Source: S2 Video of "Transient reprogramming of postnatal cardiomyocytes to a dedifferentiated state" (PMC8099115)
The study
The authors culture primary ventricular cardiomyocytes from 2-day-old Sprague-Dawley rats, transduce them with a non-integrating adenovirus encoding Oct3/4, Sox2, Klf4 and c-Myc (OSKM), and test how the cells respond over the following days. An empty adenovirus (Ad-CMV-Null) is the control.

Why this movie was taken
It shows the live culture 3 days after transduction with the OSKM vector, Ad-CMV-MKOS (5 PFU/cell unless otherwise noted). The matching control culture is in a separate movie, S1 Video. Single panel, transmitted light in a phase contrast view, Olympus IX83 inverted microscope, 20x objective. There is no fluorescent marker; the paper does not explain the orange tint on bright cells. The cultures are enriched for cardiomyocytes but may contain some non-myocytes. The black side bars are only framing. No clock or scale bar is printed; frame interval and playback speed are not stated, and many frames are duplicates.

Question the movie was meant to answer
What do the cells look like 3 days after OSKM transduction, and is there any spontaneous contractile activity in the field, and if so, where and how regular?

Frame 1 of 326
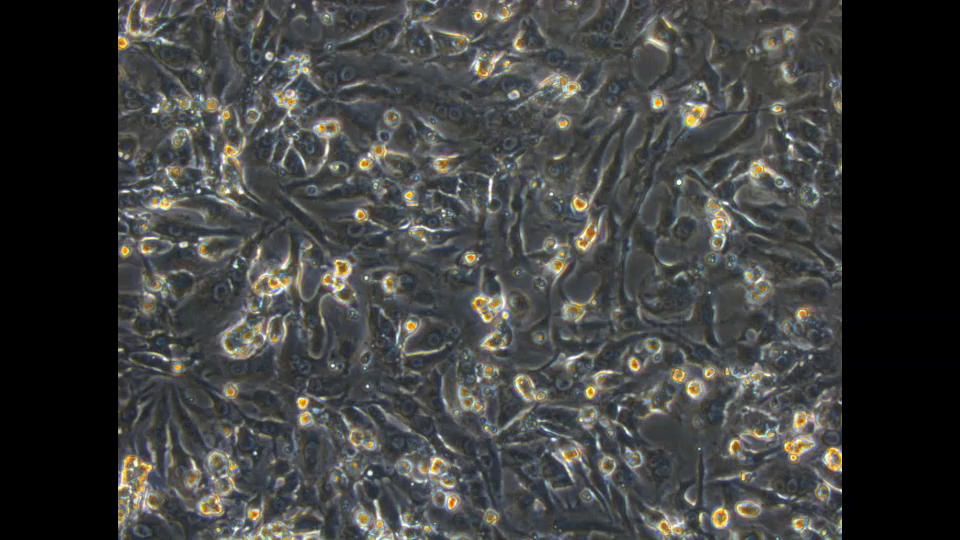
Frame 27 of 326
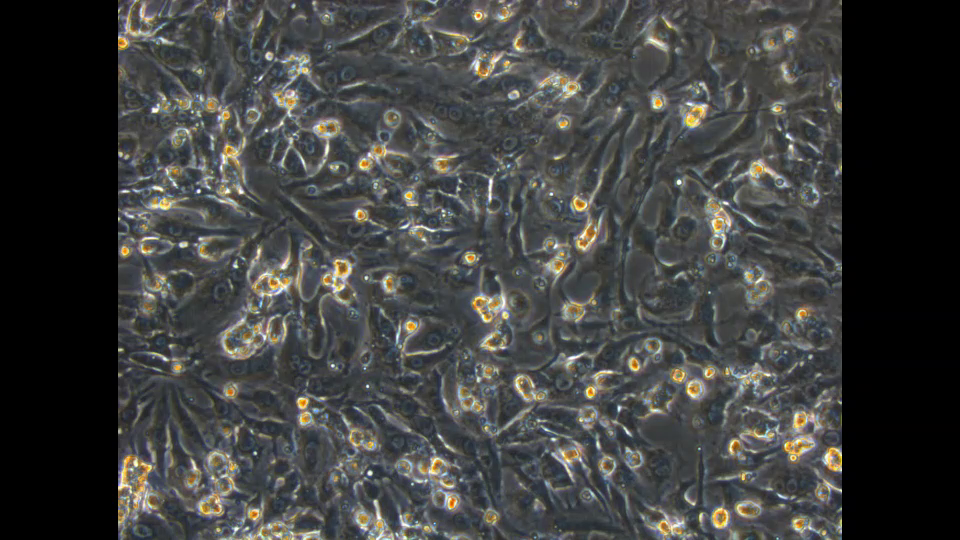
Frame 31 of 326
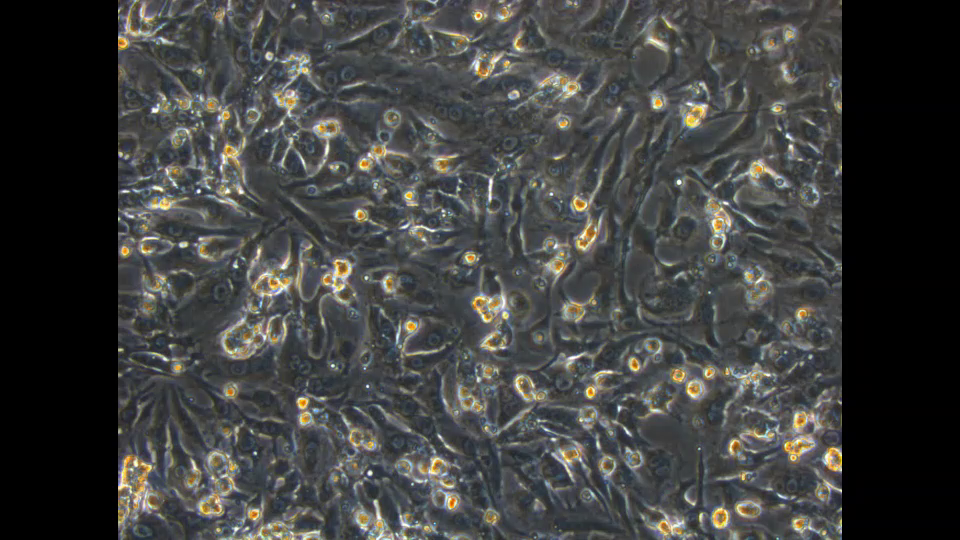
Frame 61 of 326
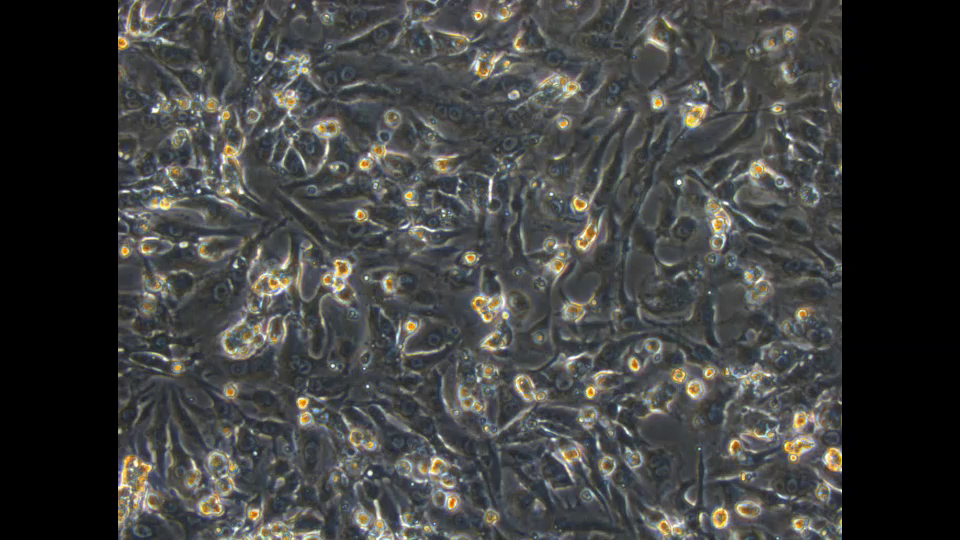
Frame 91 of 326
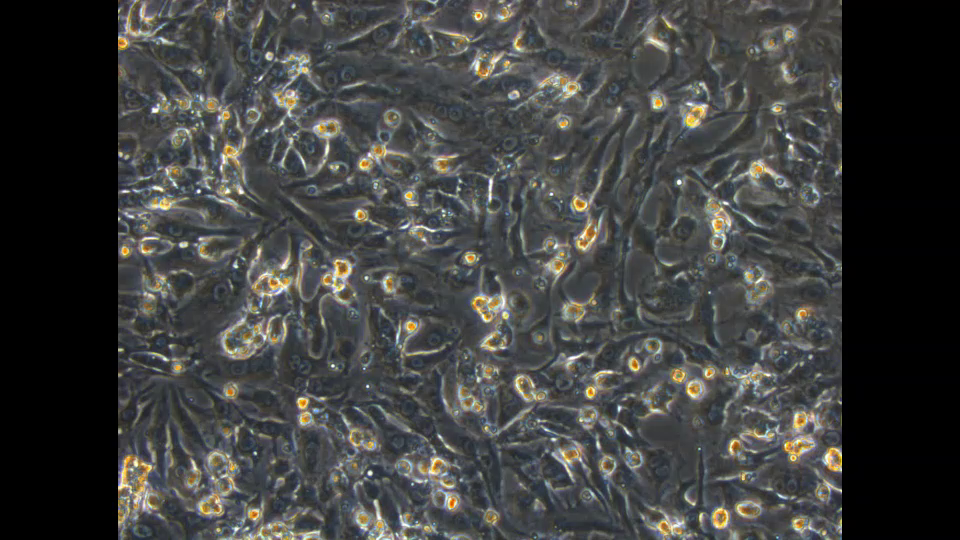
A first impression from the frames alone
One full-sized coordinated beat in an otherwise silent culture: rate and contraction strength appear uncoupled. Seen: no pull-and-recoil from frame 1 to 241, one reversible contraction starting between 241 and 243 and nearly finished by 264, then rest to 324. My notes record about 17 beats in the same number of frames for the empty-vector control, with similar displacement per beat. Established: dedifferentiation usually weakens sarcomeres and calcium handling, which would predict smaller beats. Inference: at day 3 the step most reduced may be pacemaking or impulse delivery, with shortening spared in the cells that still work. It may also be a resting gap between bursts, a poor field, or a beat set off by handling. One field per condition cannot separate these.

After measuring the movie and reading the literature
Reprogrammed heart cells beat once, and weakly
Three days after reprogramming factors were delivered, the one filmed field of rat heart cells beat once while the one filmed control field beat 17 times, and that beat moved the layer about half as much as a control beat, so these films do not show that contraction strength was spared.

The uncoupling claim needs pacing, marked cells and repeat fields. None can be had from these files: there is 1 treated and 1 control field at day 3. What follows describes those two fields, not reprogrammed cells in general.

Cultured newborn rat ventricle cells normally beat by themselves. Here they had carried four reprogramming factors for three days. The first reader saw one beat in an otherwise still film, judged it as large as a control beat, and proposed that the trigger is lost while contraction strength is kept.

The lone beat is real. The field is still to frame 240, pulls in from 243, peaks at 246-249 and has mostly relaxed by 261. Of 217 active patches, 201 start in the same distinct frame. Compression jumps recur every 30 frames without such motion. The control film has 17 beats.

The size claim fails. With a rest frame before each beat, mean displacement in the treated field is 0.25 px against 0.44-0.50 px in 8 of 8 control beats measured, and 14% of blocks move more than half a pixel against 34-38%. A known artificial movement put into the treated image was recovered (0.54 px for 0.53). Rate and field-wide motion were both low, so the argument for uncoupling loses its basis.

Several measurements cut the other way. The most mobile block of the treated field moves as far as in most control beats. Windows of the two fields overlap slightly. Day-10 control tissue has quadrants moving as little as 0.15 px. A day-20 control shows only 5 peaks with long pauses; treated fields show 4 at day 10 and 7 at day 20. Field, batch and age thus change both rate and size, so one field per condition cannot give a vector effect.

The best reading is the paper's own: at day 3 autorhythmic contraction ceases in cells of altered shape, with more disassembled sarcomeres and lower myosin transcripts. Since about 37% of nuclei are SOX2-positive, a contracting remnant is expected; that the remnant made this beat is inference. The passages read do not mention the beat, so 'cessation' is slightly too absolute for the whole field, although the authors limit it to altered cells. Dedifferentiating heart cells are known to lose both striations and normal membrane currents, and sodium channel block can lower rate without amplitude, so uncoupling is possible. These films do not show it.

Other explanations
1. Rate falls while contraction strength is spared (first reader): about 8%. FOR: the most mobile blocks in S2 match S1 (2.7 px), and mean motion among blocks >0.5 px is 0.82 against 0.84-0.92. AGAINST: the latter is selected by its threshold; field mean, p90, p99 and moving area are all below all eight S1 beats measured. The direct test (marked cells, pacing) cannot be run here.
2. Chance resting gap, or a poor field, no vector effect: about 22%. FOR: S5 control has gaps of 87-108 file frames; S3 control has weakly moving quadrants; neonatal cultures show long pauses (one 6.07 s interval; pauses between bursts). AGAINST: S2 is silent for about 240 frames, about twice the longest gap in any other movie (S6, 111 frames), and a gap alone does not explain the smaller beat.
3. Stage knock, medium disturbance or keyframe artefact: about 2%. AGAINST: whole-film drift is about 0.3 px, the global median shift was removed, motion is patchy with some blocks over 2 px and neighbours still, and nine other keyframes give no such motion. Handling as an electrical trigger cannot be tested.
4. More rounded or loose cells in S2 (103 orange objects against 22 in S1) hide or replace beating cells: possible contributor, not exclusive. AGAINST as sole cause: S4 has 101 and beats at 0.41-0.51 px.

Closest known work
Nearest, opened: PMC8099115, the source paper, same films; reports cessation of beating at day 3 with sarcomere disassembly. Left as new: only that S2 contains 1 residual beat, and its measured size.
PMC2933247 (opened, passages): dedifferentiating mammalian cardiomyocytes lose striations and IK1 and depolarise, some lose cTnT; shows contractile and electrical loss together; no OSKM, no rate against amplitude in the passages read.
PMC5244425 (opened, passages): TTX lowers the frequency of spontaneous calcium oscillations in cultured rat ventricular cells without changing amplitude; precedent that the two can separate, by drug, not by reprogramming.
PMC9541716 and PMC4452796 (opened, passages): irregular beating and pauses in cardiomyocyte cultures; support the chance-gap rival.
PMC8762525 (opened, passages): commentary on OSKM in mouse heart; raises possible loss of key functional attributes; no beat analysis in the passages read. PMC8664274 was searched for beat and contraction words, no match. The original Chen 2021 paper was not opened.
PMC4558647 (not opened, search result only): soft matrix and dedifferentiation of neonatal cardiomyocytes.

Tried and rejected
Frame differencing alone for counting: rejected, keyframe jumps every 30 frames swamp small motion. Keyframe origin of the beat: rejected, nine other keyframes give no such motion. Locally beating single cells in frames 1-240: only one-sample jumps among those traced. Under-reading of motion in S2: rejected by a synthetic warp. One fixed rest frame for all S1 beats: replaced by a rest frame before each beat, because of incomplete relaxation; result unchanged. Low texture as cause of low motion in S2: texture is higher there than in S1 (44 against 31). Not run: a comparison restricted to matched cell types or cell density, and a rest-matched day-3 control beat (S1 never rests that long; S4, after a gap of 60 frames, gives 0.51 px).

